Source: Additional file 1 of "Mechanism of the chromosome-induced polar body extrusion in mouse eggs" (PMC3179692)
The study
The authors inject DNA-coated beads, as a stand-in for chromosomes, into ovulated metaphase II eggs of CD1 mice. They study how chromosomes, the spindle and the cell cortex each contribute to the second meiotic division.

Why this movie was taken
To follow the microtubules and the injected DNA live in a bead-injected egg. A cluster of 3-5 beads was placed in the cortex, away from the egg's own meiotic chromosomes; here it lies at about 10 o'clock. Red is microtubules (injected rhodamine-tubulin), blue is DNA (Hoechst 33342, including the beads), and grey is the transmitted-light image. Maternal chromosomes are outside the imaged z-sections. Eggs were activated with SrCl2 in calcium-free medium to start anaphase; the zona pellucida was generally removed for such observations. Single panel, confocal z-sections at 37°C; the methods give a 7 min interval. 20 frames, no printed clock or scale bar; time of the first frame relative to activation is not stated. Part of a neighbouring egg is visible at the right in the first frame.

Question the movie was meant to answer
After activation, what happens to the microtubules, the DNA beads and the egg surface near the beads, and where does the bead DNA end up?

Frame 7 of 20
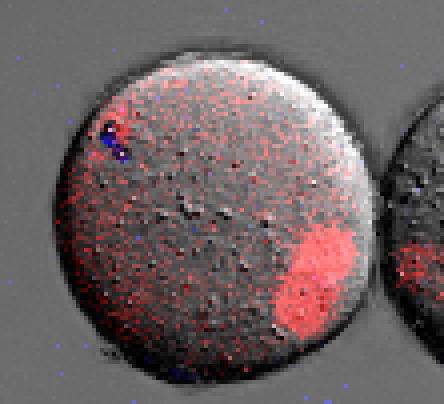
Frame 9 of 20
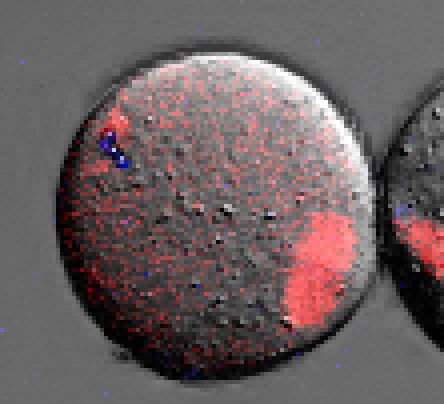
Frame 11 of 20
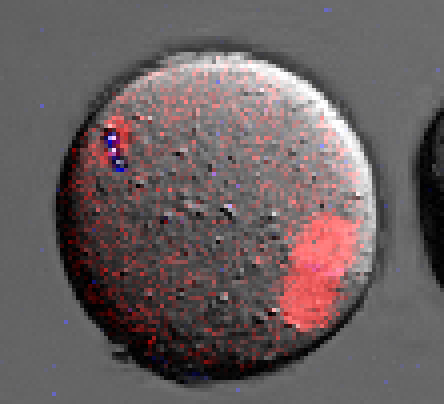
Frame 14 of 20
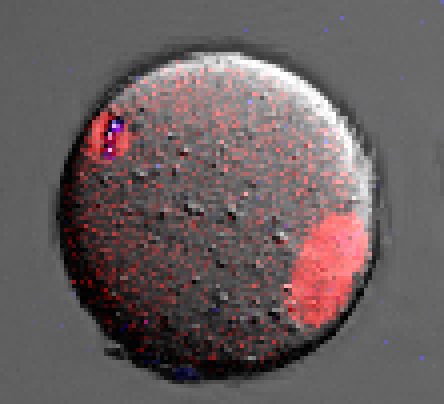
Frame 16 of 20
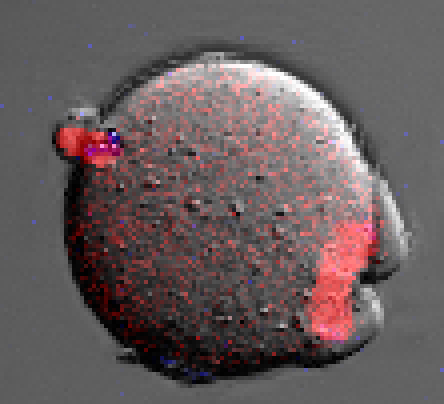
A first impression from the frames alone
The bead spindle turns toward upright before any bud or furrow, and largely before the maternal chromosomes leave the equator. Seen: the bead row turns in one direction from pointing inward (frame 9) to nearly parallel to the membrane (frame 14), with tubulin moving to its membrane and cytoplasmic sides. The maternal spindle still has its equatorial DNA band at frame 13 and stays parallel to the cortex until after furrowing. Established: normal meiosis II rotation follows anaphase onset and depends on the furrow and on cortical attraction of both chromatid sets (PMC8448345). Inference: a small spindle with one central DNA mass may be turned by another mechanism, such as one end being captured by the cortex, cytoplasmic flow, or lower drag.

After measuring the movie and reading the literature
Bead row tilts early; spindle turns later
In the one mouse egg filmed, a row of DNA beads slowly tilts beneath the egg surface, but the microtubules around it stay parallel to the surface until about when the egg's own chromosomes separate, so an early turn of the spindle itself is not shown.

What could not be tested comes first: there is one egg, one bead cluster, no 3D data, no unactivated control and no inhibitor. No mechanism is tested by this movie.

An egg's meiosis II spindle lies under the membrane and turns upright as a polar body forms. The first reader proposed that a bead-induced spindle turns early, largely before the maternal chromosomes separate, by another mechanism.

The bead row does turn (1 of 1 egg). It points nearly inward at frames 4-6, is 26 deg off the radius at 9, 71 deg at 14 and parallel to the membrane at 15. The fit is stable except for a wide range at 14, length is constant and the egg does not rotate. The outline above the beads changes by less than 1 px until the bud appears at frame 16. The maternal DNA band is strongest at 13 and gone at 14, and the maternal spindle turns only after its furrow. Those parts stand.

But the row is not the spindle. Two measures of tubulin orientation, one with beads masked and one from the tubulin outline alone, stay roughly tangential to the membrane through frame 12 (outline unstable at 10), while the row turns about 35 deg between frames 4 and 12. At 13-15 they disagree: the outline remains tangential and then becomes round, while the masked fit is undefined and then radial. Both are radial at 16. The microtubules therefore re-orient somewhere between 12 and 16, overlapping maternal anaphase and the first bud. From frame 9, only 25 of the row's 73 deg come by frame 13. 'Largely before' is not right, and 'upright before any bud' is shown for the row, not for the spindle. The tubulin flanking both sides of the row at 14 keeps a short upright spindle possible at that time.

This fits print. The legend of this movie says that the bead spindle rotates from horizontal to vertical. The laboratory's 2009 paper reports near-synchronous anaphase of bead and maternal spindles, coupled to re-orientation to about 90 deg. Later work ties maternal rotation to anaphase, furrowing and cortical attraction.

What is left is small: in one egg, beads tilted about 40 deg relative to their microtubules before anaphase. I infer settling of a stiff bead chain in a weak, lopsided array; wobble and out-of-plane tubulin changes are not excluded. 3D tracking of many bead spindles, with and without activation, would settle it.

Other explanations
1. True early turn of the whole bead spindle (first reader). For: steady row turn from about frame 6; tubulin on both sides of the row in most frames (boxes that turn with the row, so weak evidence). Against: tubulin axis does not follow in frames 4-12. About 10%.
2. Out-of-plane change. For: display is a single section or projection; ring-like tubulin at 12-14 could be a partly end-on view; the laboratory reports a z rotation making a bead spindle look round. Against for the row: constant length. About 10% as main cause of the tubulin change.
3. Egg rotation or drift: excluded.
4. Random wobble of the beads: row angle also wanders in frames 1-5 and swings back in 17-20; no unactivated control. Not excluded for the slow phase.
5. The paper's model, cap protrusion plus furrow turning the spindle: not contradicted by this movie, because the tubulin is unambiguously radial only at 16, the frame where the bud appears.

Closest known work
Nearest: PMC2664963 (opened), same laboratory and method, 7 min interval. Bead and maternal spindles enter anaphase almost together; the transition is 'coupled with re-orientation' to about 90 deg; beads move to one pole before polar body extrusion; beads stay at the equator in metaphase. Left as new: only the slow tilt of the bead row relative to its microtubules, in one egg.
PMC8448345 (opened): maternal rotation follows anaphase onset with variable start and needs RhoA furrowing and Cdc42-dependent attraction; with PLK1 inhibited 10 of 35 spindles still spin around the periphery. No bead spindles in passages read.
PMC2746308 (opened): sperm or bead chromatin gives ectopic polar bodies, whole mass to one pole; a word search found no mention of rotation.
PMC6168559 (abstract only): meiosis I spindle migration after anaphase onset.

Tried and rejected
Withdrawn on checking: (1) that the spindle is already upright at frame 15, one frame before the bud: the harmonic fit says so, the outline fit does not. (2) A threefold tubulin rise at frames 13-15 depended on a threshold; the plain background-subtracted sum rises about 1.5-1.6 fold (9447, 14454, 15178), while bead blue also rises (1699, 1969, 2665), so part may be focus.
Measures that went against my reading: fixed boxes show tubulin flanking the row on both sides in most frames, but they turn with the row; the harmonic axis is centre-sensitive at 6 and 12-14; blob axis is unstable at frame 10 (32-66 deg).
Rejected: thresholded, bead-centred second moment, which followed uneven lobes. Positive control: the harmonic reads the radial bridge at 16-20 as 160-188 deg; the blob outline does so at 16 but is unstable at 17-20 because it merges bridge and background, so it is the weaker method once the bridge forms.
Brightness step at frame 7 does not coincide with the turn; no duplicate frames. Maternal red is display-saturated, so it cannot serve as an intensity control.

